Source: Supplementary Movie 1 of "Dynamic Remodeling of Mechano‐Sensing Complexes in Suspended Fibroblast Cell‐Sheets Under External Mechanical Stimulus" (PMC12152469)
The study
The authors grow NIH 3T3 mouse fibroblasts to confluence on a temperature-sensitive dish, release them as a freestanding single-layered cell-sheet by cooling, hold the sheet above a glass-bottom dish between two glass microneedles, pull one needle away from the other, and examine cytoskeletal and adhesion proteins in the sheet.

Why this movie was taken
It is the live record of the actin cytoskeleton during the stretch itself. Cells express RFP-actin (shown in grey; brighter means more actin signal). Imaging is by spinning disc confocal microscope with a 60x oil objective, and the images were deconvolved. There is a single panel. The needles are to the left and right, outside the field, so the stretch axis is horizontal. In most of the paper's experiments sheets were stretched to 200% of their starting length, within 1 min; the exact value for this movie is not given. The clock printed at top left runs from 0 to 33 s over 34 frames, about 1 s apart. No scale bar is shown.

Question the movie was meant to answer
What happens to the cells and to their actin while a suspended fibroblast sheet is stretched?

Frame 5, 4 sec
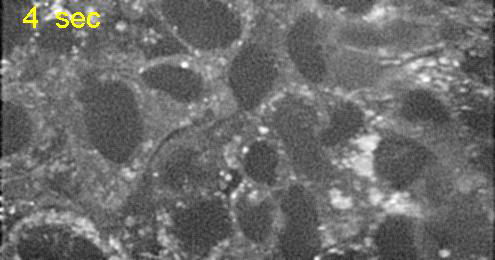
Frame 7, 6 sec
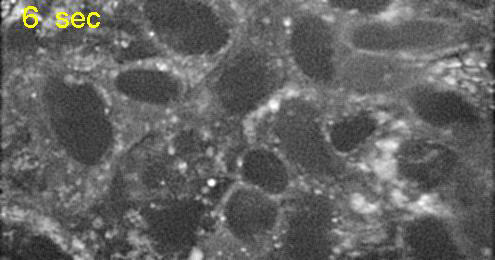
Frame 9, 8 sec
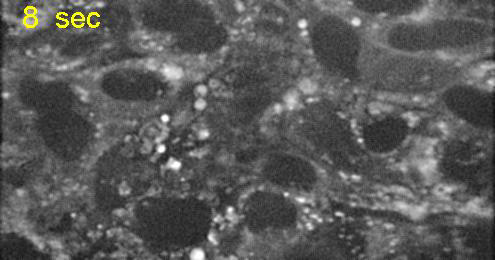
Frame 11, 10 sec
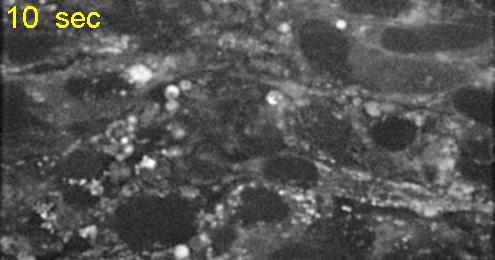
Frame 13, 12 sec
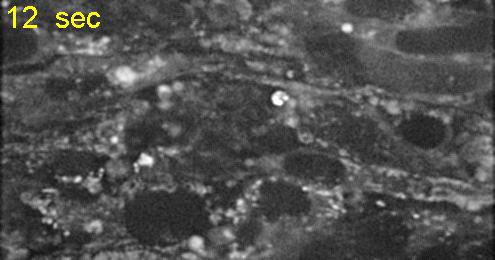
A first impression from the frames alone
Nuclear elongation is front-loaded: small nuclei take early strain, then almost stop while the tissue keeps extending. Seen: between 3 and 8 s the two small central nuclei turn from upright or round to wide along the axis. From 8 to 19 s the patch keeps lengthening strongly, but these nuclei mainly translate, and the large lower-left nucleus keeps its shape. Known: nuclei can stiffen at high strain through lamin A/C. Inference: early load reaches the nucleus while the cell is slack and rounded. Later strain then falls on cytoplasm and borders, either because the nucleus stiffens or because its cytoskeletal coupling slips. Caveat: the optical plane shifts at 6-8 s, so part of the early widening could be a different section through the same nucleus.

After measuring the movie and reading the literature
Some nuclei stop stretching before the sheet does
In one free-hanging mouse fibroblast sheet pulled to about twice its length in 20 seconds, three of the four nuclei that could be followed throughout stopped lengthening after 8-9 seconds while the sheet went on, but the fourth, one of the two originally flagged, kept lengthening.

Not tested, and needed for any claim about cause: the stretch of each nucleus's own cell, a nuclear label in 3D during the pull, lamin or LINC perturbation, and a second sheet.

The first reader saw two small nuclei widen early and then merely drift while the sheet went on lengthening. I asked whether the sheet really outlasted its nuclei, and whether focus created the effect.

The sheet itself is pulled fastest at the start: 1.6x by 8 s and about 2.25x by 19 s by optical flow checked on a synthetic stretch, with landmark spacing in agreement. Early nuclear lengthening is therefore expected, and only strain relative to the tissue is informative.

On that measure 3 of 4 nuclei followed throughout stop early. B is about 55 pixels wide at 8 s and stays at 52-57. The large lower-left nucleus goes from about 54-61 to 88 by 9 s and stops. D stops near 48. The fourth, A, one of the two flagged, continues from 55 to about 66-69. Coupling to tissue strain falls to about zero in the three, and from 1.07 to 0.59 in A. So the flagged pair splits one to one, and the contrast of small against large nuclei is wrong. Three further nuclei, visible only to 8-10 s, barely widened; focus makes them hard to judge, but they speak against a general rule that nuclei take the early strain.

Movie S2, a z-stack recognisable as this field before stretch, allows a focus test. The plane moved from about 5 to 8 micrometres (with weak later matches). Over those depths unstretched A has constant width and B changes by about 15%. Focus inflates B's early widening without creating it. Movie S3, after 30 min, gives about 2.1x for A, 1.4-1.7x for B and 1.45-1.6x for the large nucleus; D could not be checked. Rigid in-plane rotation fails because B passes through a round outline.

The gap between B and the large nucleus grows from 28 to 60 pixels late, but it had also grown early. Lamin stiffening beyond about 30% extension and LINC-dependent sharing of strain are known and would fit, as would local differences in cell strain.

The paper shows nuclei A and B in Figure 2B and says nuclei stayed deformed; I found no strain, timing or plateau there. What is new is small: a time course for four nuclei in one sheet, unreplicated.

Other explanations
1. Local strain differences or cell sliding, so that the cell of a stopped nucleus had itself stopped (25%). For: by frame 20 LL-B spacing grows 2.7x but A-D only 1.5x. Against: the paper says cells keep relative positions, and Fig 2B draws both A and B cells elongated at 20 s. Not settled: the cell outlines could not be tracked.

2. Focus change as main cause of early widening (10%). For: plane moves from ~4.8 to ~8 um; B's area rises from 861 to 2138 px. Against: S2 widths change little over those depths. Stays open for D, which has no S3 check.

3. Rotation of upright nuclei (10%). For: A's long axis turns from -80 to +5 degrees; B's final long axis (57) is close to its pre-stretch height (50). Against: B passes through aspect 1.02-1.05 at frames 5-7, which rigid in-plane rotation forbids; A ends at 63-69 px, beyond its pre-stretch long axis (43-49). Out-of-plane tilt is not excluded.

4. Late frames miss the widest plane (5%). Against: S3 widths agree for B and LL, though B's S3 values scatter from 49 to 59.

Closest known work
Nearest, opened: PMC12308074. MDCK monolayer on PDMS, 25% stretch; mean nuclear strain about half of cell strain, inverse to cytoplasmic strain, LINC-dependent. Same: uneven sharing of strain, varying cell to cell. Differs: adherent, small stretch, before and after only. Left as new: the second-by-second course within one >2x stretch of a suspended fibroblast sheet, in 4 nuclei.

PMC5973264 (opened): isolated nuclei, chromatin-dominated to about 30% extension, then lamin A/C stiffening. Same: two regimes. Differs: isolated nuclei on pipettes.

PMC4759536 (opened): NIH 3T3 nuclei under AFM deform within 1 s, more along the minor axis. Same: cell line. Differs: compression, strains of a few per cent.

PMC7888744 (opened): incremental static stretch of adherent U2OS, nuclear area measured. Differs: small steps, adherent.

PMC13558057 (opened in part): nucleus leaves its keratin cage in stretched epithelia; slow.

PMC6742657 (abstract only): nuclear decoupling under intense cyclic strain. PMC13640706 (abstract only): lamin A/C needed for strain stiffening in fibroblast nuclei.

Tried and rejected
First contour method failed on A after frame 9 and LL at frames 12-13 and 17-20; replaced by an ellipse-seeded contour with an independent profile width. Not used: A's late contour heights and areas (a bright rim is included), D frame 6, S3 contours that leaked (A 5.6 um; B 4.0 and 6.4 um). The ellipse seed is constant within two phases (frames 3-8 and from 9), so a step at frame 8/9 could be favoured; the profile width, also scaled from those contours, shows A 49 to 54, LL 62 to 75, B 58 to 64 and D 45 to 46 there. N1, T and NB barely widen early, but their S2 contours leak or change with depth: they count as unresolved and adverse, not as support. Direct matching of frame 34 to S3 failed (peak r 0.10), so S3 identities rest on shape and neighbours. Rejected: the small-versus-large contrast (LL stops, A does not). Focus and rigid rotation rejected as main causes only. Phase correlation does not measure stretch.

